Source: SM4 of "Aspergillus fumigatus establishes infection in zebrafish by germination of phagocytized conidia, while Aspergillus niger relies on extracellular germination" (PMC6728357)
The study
The authors inject conidia (spores) of two fungi, Aspergillus fumigatus and Aspergillus niger, into the hindbrain ventricle of zebrafish embryos about 30 hours after fertilization. They compare how each infection develops and how macrophages and neutrophils interact with the fungus.

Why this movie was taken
It follows neutrophils in a living, anaesthetised, agarose-embedded embryo infected with A. fumigatus; the caption does not mention a mutant or morpholino. The usual dose was 150 conidia. Green should be neutrophils (the mpx:GFP line; the caption does not name the line). Red is the fungus, which expresses a red fluorescent protein. Grey is transmitted light. It is a single-panel confocal time-lapse made from stacks with a 20x objective. The printed clock appears to be hours:minutes after infection, from 04:00 to 23:56. The frame interval and scale are not given; the file repeats many frames.

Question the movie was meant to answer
How do the neutrophils behave in relation to the injected fungus over this period, and does the fungus change in position, grouping or shape?

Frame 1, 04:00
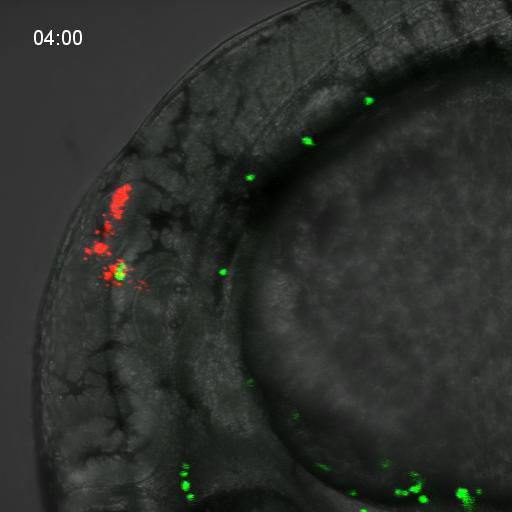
The embryo's innate immune system is meeting a fungus placed in the hindbrain ventricle, a fluid-filled brain cavity with few resident leukocytes. At this age there is no adaptive immunity, so defence rests on macrophages and neutrophils. In other zebrafish work, macrophages usually engulf Aspergillus conidia and can hold back germination, whereas neutrophils are more effective against hyphae, using oxidants and granule enzymes. This movie asks whether neutrophils come to the spores, stay, and alter their grouping or growth.

Four hours after infection, the A. fumigatus inoculum lies in the hindbrain region, dorsal to the ear vesicle, as one elongated dense mass plus smaller clumps and specks. No filaments are visible, so the fungus shows no sign of hyphal growth yet. Some clumps may be spores packed inside macrophages, but macrophages are unlabelled, and conidia can also aggregate by themselves.

Neutrophil recruitment is slight. Only one or two mpx:GFP cells overlap the fungus, at the cluster nearest the ear; in a view built from a stack, this could be contact, uptake or simply overlap in depth. Most neutrophils remain scattered along the yolk margin, with a group over the anterior yolk, where primitive myeloid cells and circulating blood are normally found, and a short row farther forward in the head.

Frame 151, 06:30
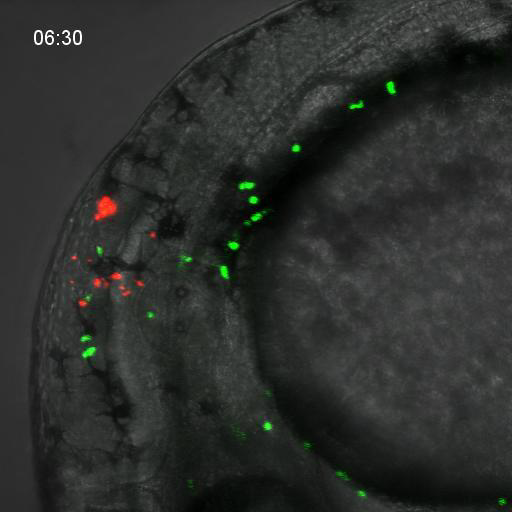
Neutrophils now visit the fungus but do not settle on it. Up to about three mpx:GFP cells touch or overlap the smaller clumps near the ear until roughly 05:40, and two of them stay side by side at the small specks there from about 04:44 to 05:14. By 06:30 most have separated, leaving at most one beside a speck and others a few cell lengths forward along the hindbrain. None gathers on the largest mass, where a single cell overlaps in passing near 06:12. Contacts that last tens of minutes and then end suggest weak or short-lived attraction, perhaps because ungerminated conidia hide their inflammatory wall sugars.

More neutrophils collect between the ear and yolk, while the anterior yolk group thins, consistent with redistribution by crawling and circulation. The transient files of cells near the ear at 05:40 probably follow vessels, though one moving cell can appear repeatedly in a stack.

The largest of the smaller clumps travels backward from about 04:50 and joins the elongated mass by about 05:10, and together they round into a compact cluster, while the remaining clumps break into scattered specks. Conidia cannot crawl, so unlabelled macrophages probably gather and carry them, although fluid movement or a tilting embryo could contribute. No hyphae are visible.

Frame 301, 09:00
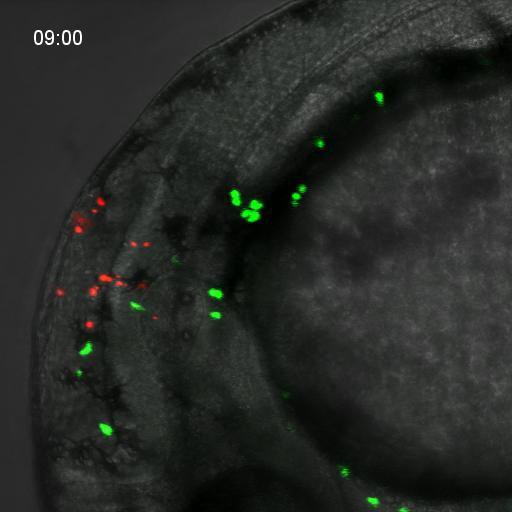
Neutrophils are still sampling the fungus without committing to it. Single mpx:GFP cells, or at most a tight pair, touch or pass over small clumps and specks near the ear at about 07:20, 07:44 and 08:36, but by 09:00 the nearest cell lies clear of them. None is seen on the largest mass. Meanwhile five or so neutrophils bunch behind the ear at the yolk margin, away from the fungus, so being available nearby does not become recruitment, probably because the spores give little attractant signal.

The large fungal mass travels: it shifts backward until about 07:24, reaches the dorsal surface and blurs at 07:44–08:00, then is sharp again by 08:12 and has moved forward along the surface by 08:36. It does so while the specks near the ear barely move, so spore-laden macrophages are likely carriers. Between 08:36 and 09:00 it gives way to separate spots and a faint haze. Macrophages carrying spores apart could explain this, but the earlier blurring reversed fully, so part of the mass has probably left the imaged depth again and this is not evidence of killing. The remaining fungus is compact, with no visible hyphae.

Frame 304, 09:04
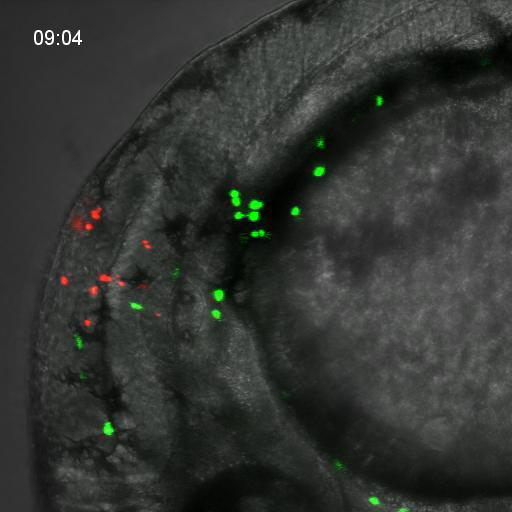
Individual fungal specks are moving independently, which strengthens the case that host cells carry them. Two specks just dorsal to the ear close the gap between them until they nearly touch, and spots near the dorsal surface also shift and draw together, while neighbouring specks beside the ear barely move. Embryo drift would displace them all alike, so unlabelled macrophages are the likely carriers, though local fluid motion remains possible. No hyphae are visible.

Neutrophils still do not engage. One beside the ear briefly stretches toward a small speck at 09:02, then shortens without clear contact, as a probing, crawling cell would. The group behind the ear persists, with two bodies drawing apart but joined by a thin strand, probably a crawling cell's trailing tail; division cannot be excluded.

Over the yolk, mpx:GFP cells vanish and others appear within two minutes, some streaked or doubled by motion during scanning. This is probably blood flow, so these appearances should not be counted as new recruitment.

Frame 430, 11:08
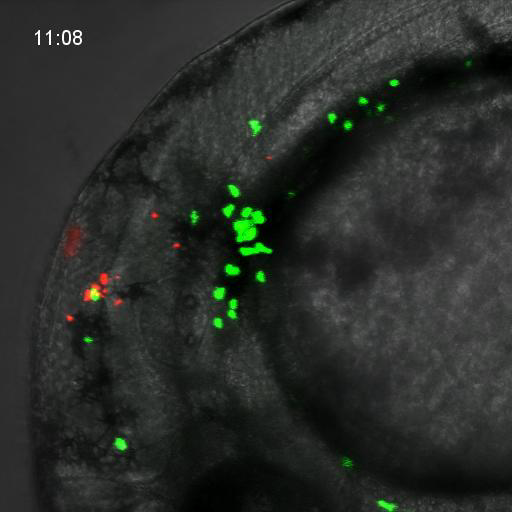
One neutrophil now stays with the fungus, the first sustained contact in several hours. An mpx:GFP cell lies elongated against the cluster dorsal to the ear at 10:28, overlaps it by 10:38 and is still there, rounder, at 11:08. It probably came from the cells crawling just forward of the cluster at 10:06. Overlapping signals could mean spore uptake, or the cell lying above or below.

The fungal specks around it draw into a tighter cluster, while two others move slowly from the hindbrain toward the tissue behind the ear, and one appears farther back, beside the yolk. Such opposite movements fit transport inside unlabelled macrophages, some leaving the infection site. Only blurred signal remains near the dorsal surface, probably out of focus. No hyphae are visible.

The group behind the ear more than doubles and spreads along the yolk margin, so neutrophils accumulate nearby, yet only one engages the fungus. Inflammatory recruitment and normal developmental expansion could both contribute.

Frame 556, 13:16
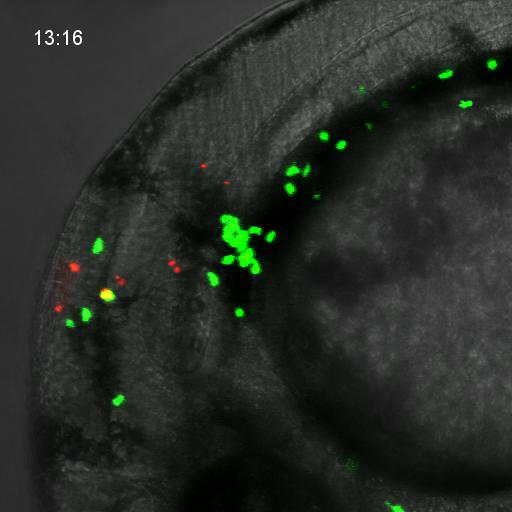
Neutrophil engagement is rising: cells now arrive from the pool behind the ear, although individual stays remain limited. The cell on the cluster is still there at about 11:26 but has left it by 11:34, so it did not settle. Single neutrophils then touch other fungal spots: one overlaps the dorsal spot at 11:58 while another covers a speck of the pair near the ear, and the dorsal spot is touched again between 12:22 and 12:52. From about 12:30 a neutrophil crosses over the ear, stretches beside the fungus at 12:46–12:54, turns back toward the ear, then returns to the cluster at 13:08. By 13:16 this compact mpx:GFP cell coincides almost completely with a fungal clump. That fits uptake, perhaps from a macrophage or dying cell, but depth overlap remains possible. Three others are nearby, suggesting a stronger attractant signal.

The fungal cluster spreads, splits by 12:12, and its dorsal part fades to haze after 12:32, probably by leaving focus rather than being killed. Two specks pair near the ear, while another wanders beside the yolk and back, consistent with macrophage carriage. No hyphae are visible. Behind the ear, neutrophils pack tightly as their ventral row thins.

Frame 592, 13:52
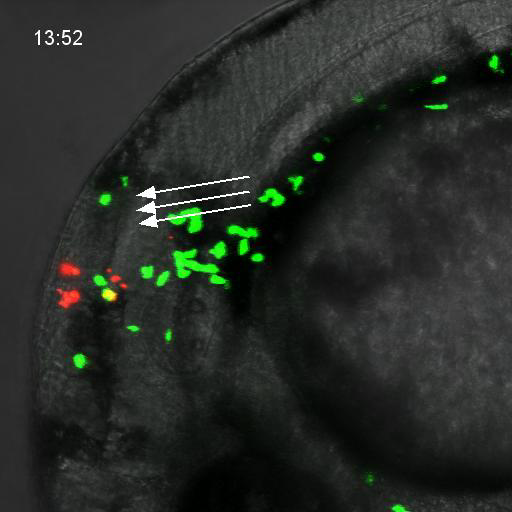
Neutrophil recruitment shifts from lone scouts to a mass advance. The pool behind the ear stays packed until about 13:40, shedding a few elongated cells forward, then loosens. Between 13:44 and 13:52 it breaks up into many stretched mpx:GFP cells spread over the ear's dorsal side, their leaders nearly at the fungus; the authors' arrows mark this direction. So many cells moving together suggests a shared attractant, probably from the fungus or damaged host cells. In other wounds and infections, neutrophils amplify such cues with leukotriene B4, but no relay is shown here.

The neutrophil coinciding with the fungal clump holds its place for all 36 minutes, making chance overlap less likely and uptake or firm attachment more likely. Two specks from near the ear join this cluster, probably carried by macrophages. The dorsal fungal haze sharpens into two larger, ragged clumps, supporting the earlier reading that it had left focus; early germination could contribute, but no distinct hyphae are visible.

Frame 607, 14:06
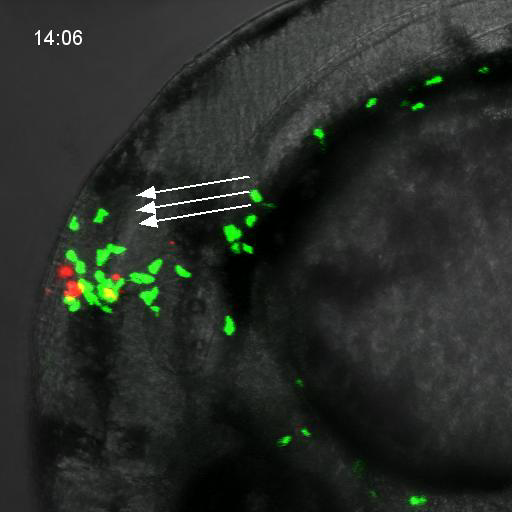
The neutrophils now swarm onto the fungus. The stream over the ear crosses several cell lengths in under ten minutes, and by 14:00 its leaders have packed around the clump that already held a neutrophil. From 14:04 mpx:GFP cells also reach the two larger dorsal clumps, and by 14:06 they overlap their near edges, the first time a group rather than a lone visitor engages the dorsal fungus. Only a handful remain behind the ear, so the pool has largely emptied forward.

Converging first on the occupied clump fits a pioneer neutrophil calling in others; in zebrafish wound swarms the pioneer likewise rounds up and stops moving before others converge (PMC8298094), and leukotriene B4 drives swarming to fungi in other work (PMC9576560). But that clump also lies nearest on their route, and fungal cues, such as newly exposed wall sugars, could draw them equally well.

The two dorsal clumps draw closer and stay compact, with no distinct hyphae, so visible filaments are not needed for this recruitment. Some small specks vanish among the neutrophils, through uptake or masking; killing cannot be judged.

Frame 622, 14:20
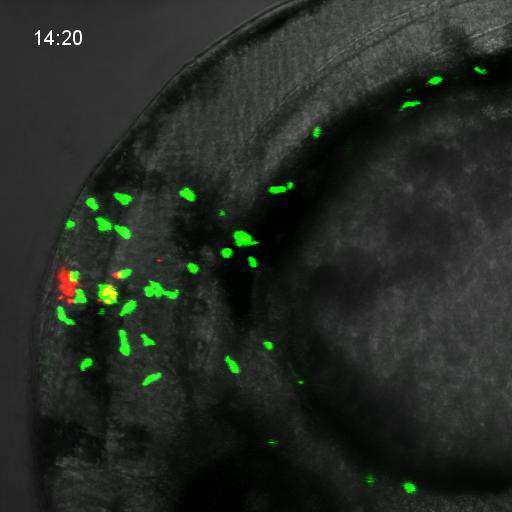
The neutrophil swarm loosens almost as quickly as it formed, without clearing the fungus. From 14:08 many mpx:GFP cells leave the packed cluster, some moving backward along the dorsal hindbrain, others forward past the fungus, stretched as if crawling. By 14:20 they are spread over several cell lengths on both sides. Most remain in the hindbrain, so this looks like a switch from converging to searching rather than full retreat. The attractant may have faded, or the cells may have become desensitised to it, as in mouse swarms. Either way, a self-sustaining relay now seems less likely.

A few cells stay: one still coincides with the long-occupied clump, strengthening the case for uptake or firm attachment; another touches the speck beside it by 14:20, and a few border the dorsal mass. Stragglers still advance from behind the ear, but fewer.

The two dorsal clumps merge into one ragged mass, perhaps pushed or carried by phagocytes. It has not obviously shrunk, and no distinct hyphae are visible.

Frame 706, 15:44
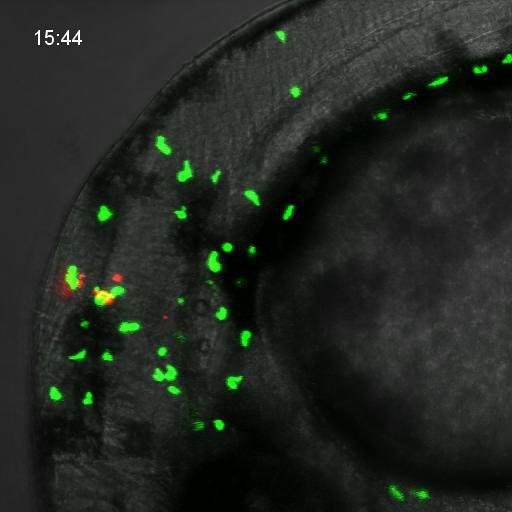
The swarm gives way to patrol: neutrophils disperse through the head, and some now crawl well beyond the infected region. From about 14:50 mpx:GFP cells multiply over the anterior trunk, reaching several cell lengths along it by 15:44, while others move forward from the hindbrain. This extends the earlier search into partial departure and could resemble the reverse migration seen after zebrafish wounding. However, single neutrophils already patrolled the trunk before the swarm, and these cells cannot be traced back to it.

Visits to the fungus continue but stay small. Two neutrophils touch the dorsal mass at 14:36, another overlaps it at about 15:02–15:08, and one lies on it again at 15:44. About four crowd the long-occupied clump at 15:32, thinning to two by 15:44, so the local cue is probably weaker or intermittent rather than gone. That clump keeps its overlapping neutrophil signal, but could be held by successive cells.

The dorsal mass turns hazy by 15:16, more likely losing focus than being killed. A neighbouring exposed speck persists largely unattended. No distinct hyphae are visible.

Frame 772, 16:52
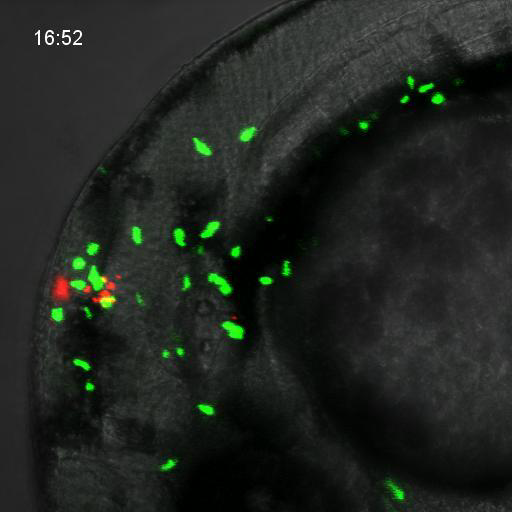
Neutrophils keep revisiting the fungus in small groups, so the local cue seems to persist without restarting the swarm. Cells repeatedly touch the long-occupied clump; others overlap the dorsal mass at about 16:08 and 16:24, and strongly at 16:40, but by 16:52 that mass is largely uncovered while five or six mpx:GFP cells sit around or between the fungal groups. The dorsal mass is dense again from 15:56, supporting the view that its earlier haze was loss of focus and not killing. Several small specks now surround the occupied clump, perhaps shed, carried in by phagocytes or simply unmasked; no distinct hyphae are visible.

One speck dorsal to the ear, with neutrophils passing close by until 16:30, then crosses the ear in about ten minutes and stops on its yolk side by about 16:40. No mpx:GFP cell touches it during the crossing, and a large neutrophil comes alongside only at about 16:50. An unlabelled macrophage is therefore the likely carrier.

Fewer neutrophils remain in the forward head. Others briefly gather above the ear around 16:28–16:40, then spread out, while trunk patrol continues.

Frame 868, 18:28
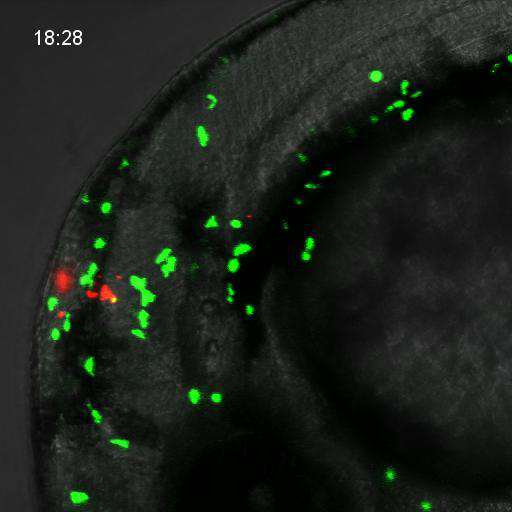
Neutrophils regroup behind the ear and then approach the fungus in small, loosely timed groups. They gather behind and just dorsal to the ear by 17:24–17:40, loosen by 17:56, then some move dorsally. A few reach the long-occupied clump from its ear side at about 18:12–18:20 and draw back; by 18:28 six or so mpx:GFP cells form a loose line and a pair facing it, a short distance away. This fits renewed attractant release, though chance clustering of patrolling cells is possible.

In that clump, the overlapping mpx:GFP signal shrinks from about 17:40, rises with this brief visit, and is down to a small spot by 18:28, while the surrounding specks draw together into a compact mass. The associated neutrophil may be leaving or dying; a dying cell could itself recruit others, but death is not shown. The dorsal mass fades and returns with focus, with a neutrophil passing over it near 18:04, and no distinct hyphae are visible.

The speck near the ear separates from the large neutrophil by 17:08. A similar speck appears progressively farther back along the yolk margin until 18:12, then nearer the ear, without a matching mpx:GFP cell, favouring macrophage carriage.

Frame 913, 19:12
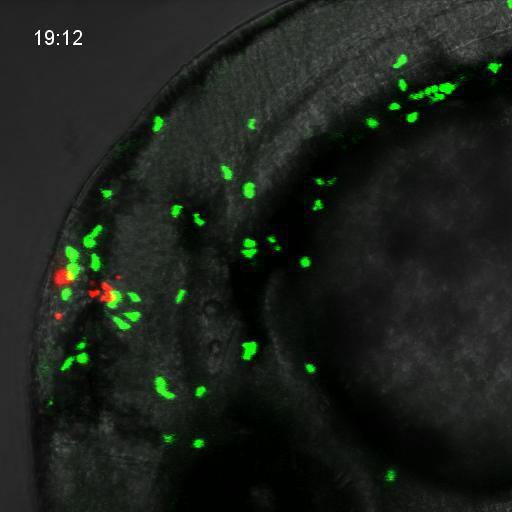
Neutrophils re-engage both fungal groups, but through intermittent visits rather than one continuous advance. The chain seen at 18:28 has broken up by 18:34–18:42. Small groups re-form between the ear and the long-occupied clump, and a thin, branched neutrophil reaches it by 19:04. By 19:12 one mpx:GFP cell overlaps the clump, with three elongated cells fanned out beside it and roughly pointing at it, suggesting polarisation toward a local cue. Neutrophils also overlap the dorsal mass at 19:08–19:16, after brief contacts at 18:32–18:40.

The clump's small overlapping mpx:GFP spot persists until the new cell arrives, possibly a remnant of the earlier neutrophil; debris from it could help attract others, but its death is not shown.

The files of cells along the hindbrain at 18:50–19:04 may mark a shared crawling route, although a moving cell can appear repeatedly in a stack. The fungus stays compact, without distinct hyphae, and a nearby speck remains unattended.

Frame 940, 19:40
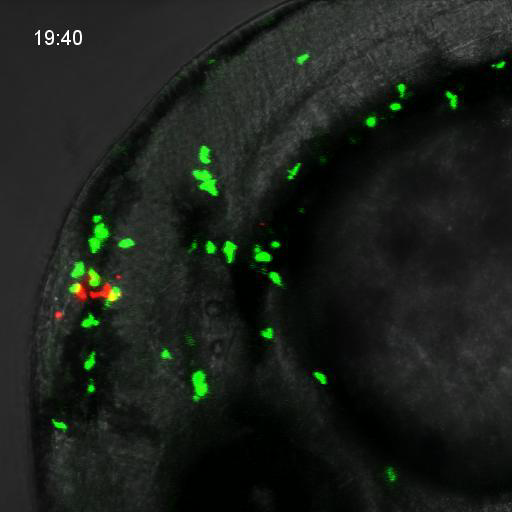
Part of the fungus is now moved through the tissue while neutrophils work around it. The dorsal mass stays in place until about 19:30, stretches toward the long-occupied clump at 19:34, and by 19:40 lies against it, away from the dorsal surface. The small specks on either side stay put, so drift or tilt of the embryo is unlikely. A phagocyte loaded with spores, probably an unlabelled macrophage, could crawl this far in ten minutes; crowding neutrophils might also push or pull it. The mass looks smaller afterward, but masking or depth could explain that, so killing cannot be judged.

Neutrophils touch the mass only briefly at 19:16, then overlap its edges from about 19:30 to 19:40, as it shifts. The clump keeps an overlapping mpx:GFP cell throughout, while the fanned cells beside it disperse, so their apparent polarisation was short-lived. Others line up forward along the hindbrain, and a few regroup behind the ear. No distinct hyphae are visible.

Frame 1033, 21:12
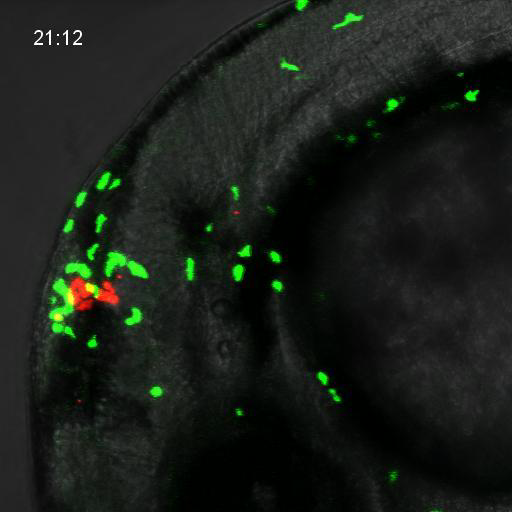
Neutrophils build a second gathering around the fungus, slower than the first swarm, and by 21:12 they partly ring it. Two mpx:GFP cells or small groups overlap opposite ends of the joined mass at 19:54–20:10, mostly its ear side, and more cells crowd the border from 20:26, with a short chain on the ear side at 20:40. From 20:44 contact shifts to the dorsal part, where neutrophils cover more than half of the fungal signal at 20:46–20:52. By 21:12 this cover has drawn back mostly to the edges, elongated cells line the dorsal edge with others strung out behind along the hindbrain, and the forward head has nearly emptied. A renewed local cue, perhaps from dying host cells or newly exposed fungal wall, probably draws and holds them.

The combined fungal mass becomes larger, denser and more lobed: it covers about a third more area at 21:12 than at 20:10. The gain lies in the dorsal part, which now exceeds its size when last dense and in focus, while the ear-side lobe does not grow. Spore swelling or early germination is therefore likely, though spores entering the imaged depth could add to it; no distinct hyphae are visible. Either way, there is no evidence of clearance. The separate dorsal speck, touched briefly at 20:10, is covered by a neutrophil at 21:12, consistent with attachment or uptake.

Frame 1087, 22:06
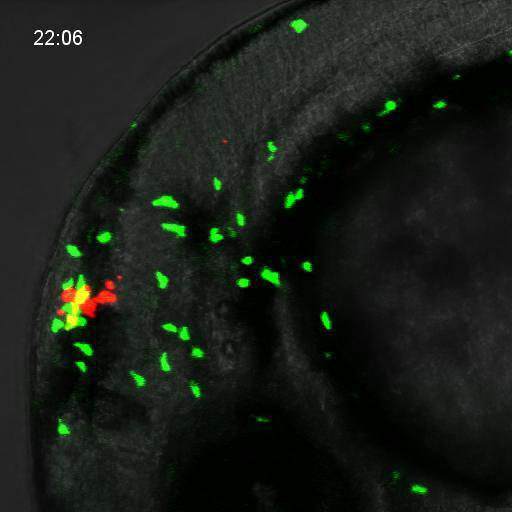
Neutrophils now switch from ringing the fungus to holding its core. The ring loosens by 21:30, while mpx:GFP overlap expands from the edges to a broad patch over the dorsal part of the mass and stays there, covering roughly three quarters of it at 22:06, the most extensive sustained contact so far. Several neutrophils are probably attached to or entering the mass, perhaps taking up spores, though cells lying above or below it would look similar, and they may exchange places. The ear-side lobe is touched at 21:28–21:44 and again near 21:54, then left exposed, so attraction or access is uneven.

Other neutrophils keep circulating: a group gathers along the hindbrain behind the fungus at 21:48–21:56, then thins as cells spread around the ear. The cue therefore retains a few cells without holding all arrivals.

The neighbouring dorsal speck is uncovered again, then merges with the edge of the mass around 22:00. Another speck wanders from behind the ear into the anterior trunk without a consistent neutrophil partner, again favouring macrophage carriage.

The fungus enlarges further under this cover, by about a fifth in area between 21:12 and 22:06, all in the dorsal part the neutrophils hold. Continued swelling or early germination would explain this best, and would expose more wall sugar; spores rising into focus could add to it. No distinct hyphae are visible.

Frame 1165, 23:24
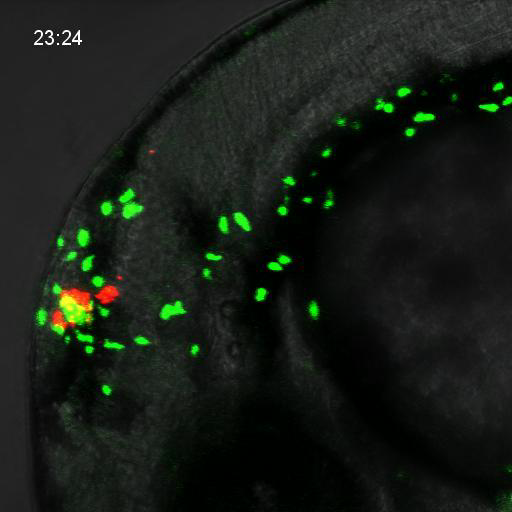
Neutrophils keep hold of the fungal core while those around it come and go, so the local cue now retains cells for about two hours. The mpx:GFP overlap stays on the main mass throughout, but its outline keeps changing and by 23:24 it is a rounded, mottled patch. That fits several attached or spore-laden neutrophils shifting or replacing one another, though depth overlap remains possible.

The ear-side lobe is visited repeatedly between about 22:12 and 22:54, with up to half of it overlapped, then is mostly exposed; by 23:24 it is compact and separate from the main mass. Phagocytes may have pulled it away. The tiny speck beside it stays put and unattended.

Around the mass, neutrophils gather along the hindbrain behind it, and by 23:24 a short row lies just forward of it. Many others line the yolk margin, so recruitment remains partial.

The trunk speck travels to the dorsal surface, then forward toward the hindbrain, without a steady neutrophil partner, so macrophages may carry spores back as well as away. The neutrophil-held mass is somewhat larger still, while the ear-side lobe is not, so contact has not stopped fungal enlargement. No distinct hyphae or clearance is visible.

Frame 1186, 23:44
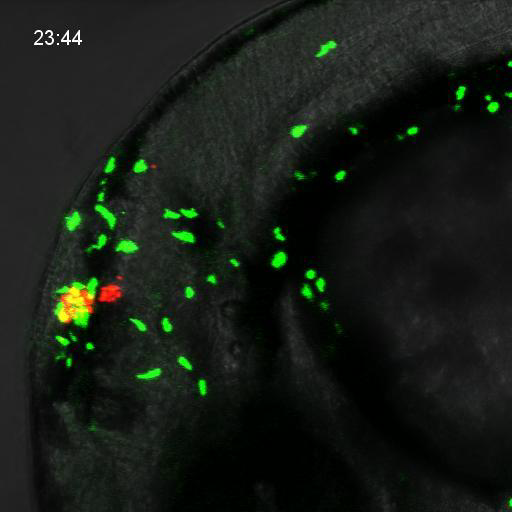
The neutrophils tighten their hold on the main fungal mass, while exchange with the surrounding tissue continues. From 23:28 the mpx:GFP overlap extends over nearly the whole mass, including the small forward lobe that was partly exposed at 23:24, and by 23:44 it is finely interleaved with fungal signal. Several neutrophils attached to or carrying spores would produce this, though stacking in depth could too. The mass draws in, covering about a fifth less area at 23:44 than at 23:30, as the forward lobe is pulled in. Compaction or masking would explain this; a similar dip near 22:30 reversed, so it is not evidence of clearance. No distinct hyphae are visible.

Retention is still selective. A neutrophil overlaps the ear-side lobe at 23:38, but the lobe is exposed again by 23:42, so that visit lasted only minutes. Perhaps its spores are shielded inside macrophages or expose less wall sugar.

Around the mass, a branched forward group at 23:28 scatters into small cells or fragments, while cells behind it spread along the hindbrain. Others patrol the anterior trunk from 23:34. One neutrophil lies beside the wandering speck by 23:42–23:44 without overlapping it, so uptake is not shown.

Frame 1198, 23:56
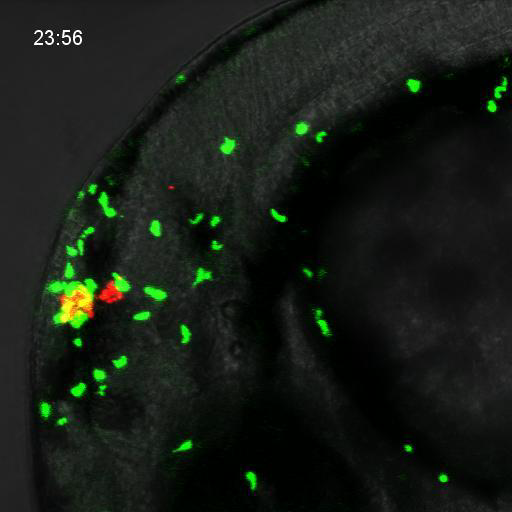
Neutrophils still hold the main fungal mass as the movie ends, and new arrivals renew their cover. A large mpx:GFP body, one cell or several pressed together, abuts the mass's rear edge at 23:52; by 23:56 several cells rim that side, while overlap persists over the core. Another neutrophil reaches the ear-side lobe by 23:56, covering its edge and the tiny speck long left unattended. That lobe is therefore accessible, though uptake cannot be judged from one contact.

The wandering speck drifts back toward the ear, while the neutrophil once beside it probably moves off into the trunk. Their separation again favours an unlabelled macrophage as carrier. Other neutrophils disperse forward into the head, so retention remains local.

Over 20 hours, sparse visits gave way to a brief swarm, then sustained selective contact. The fungus was regrouped and partly scattered, probably by phagocytes, and from about 20:10 its combined mass grew to roughly one and a half times its area without forming distinct hyphae. Restrained growth, with neither clearance nor open hyphal invasion, fits best; spore viability was not measured.

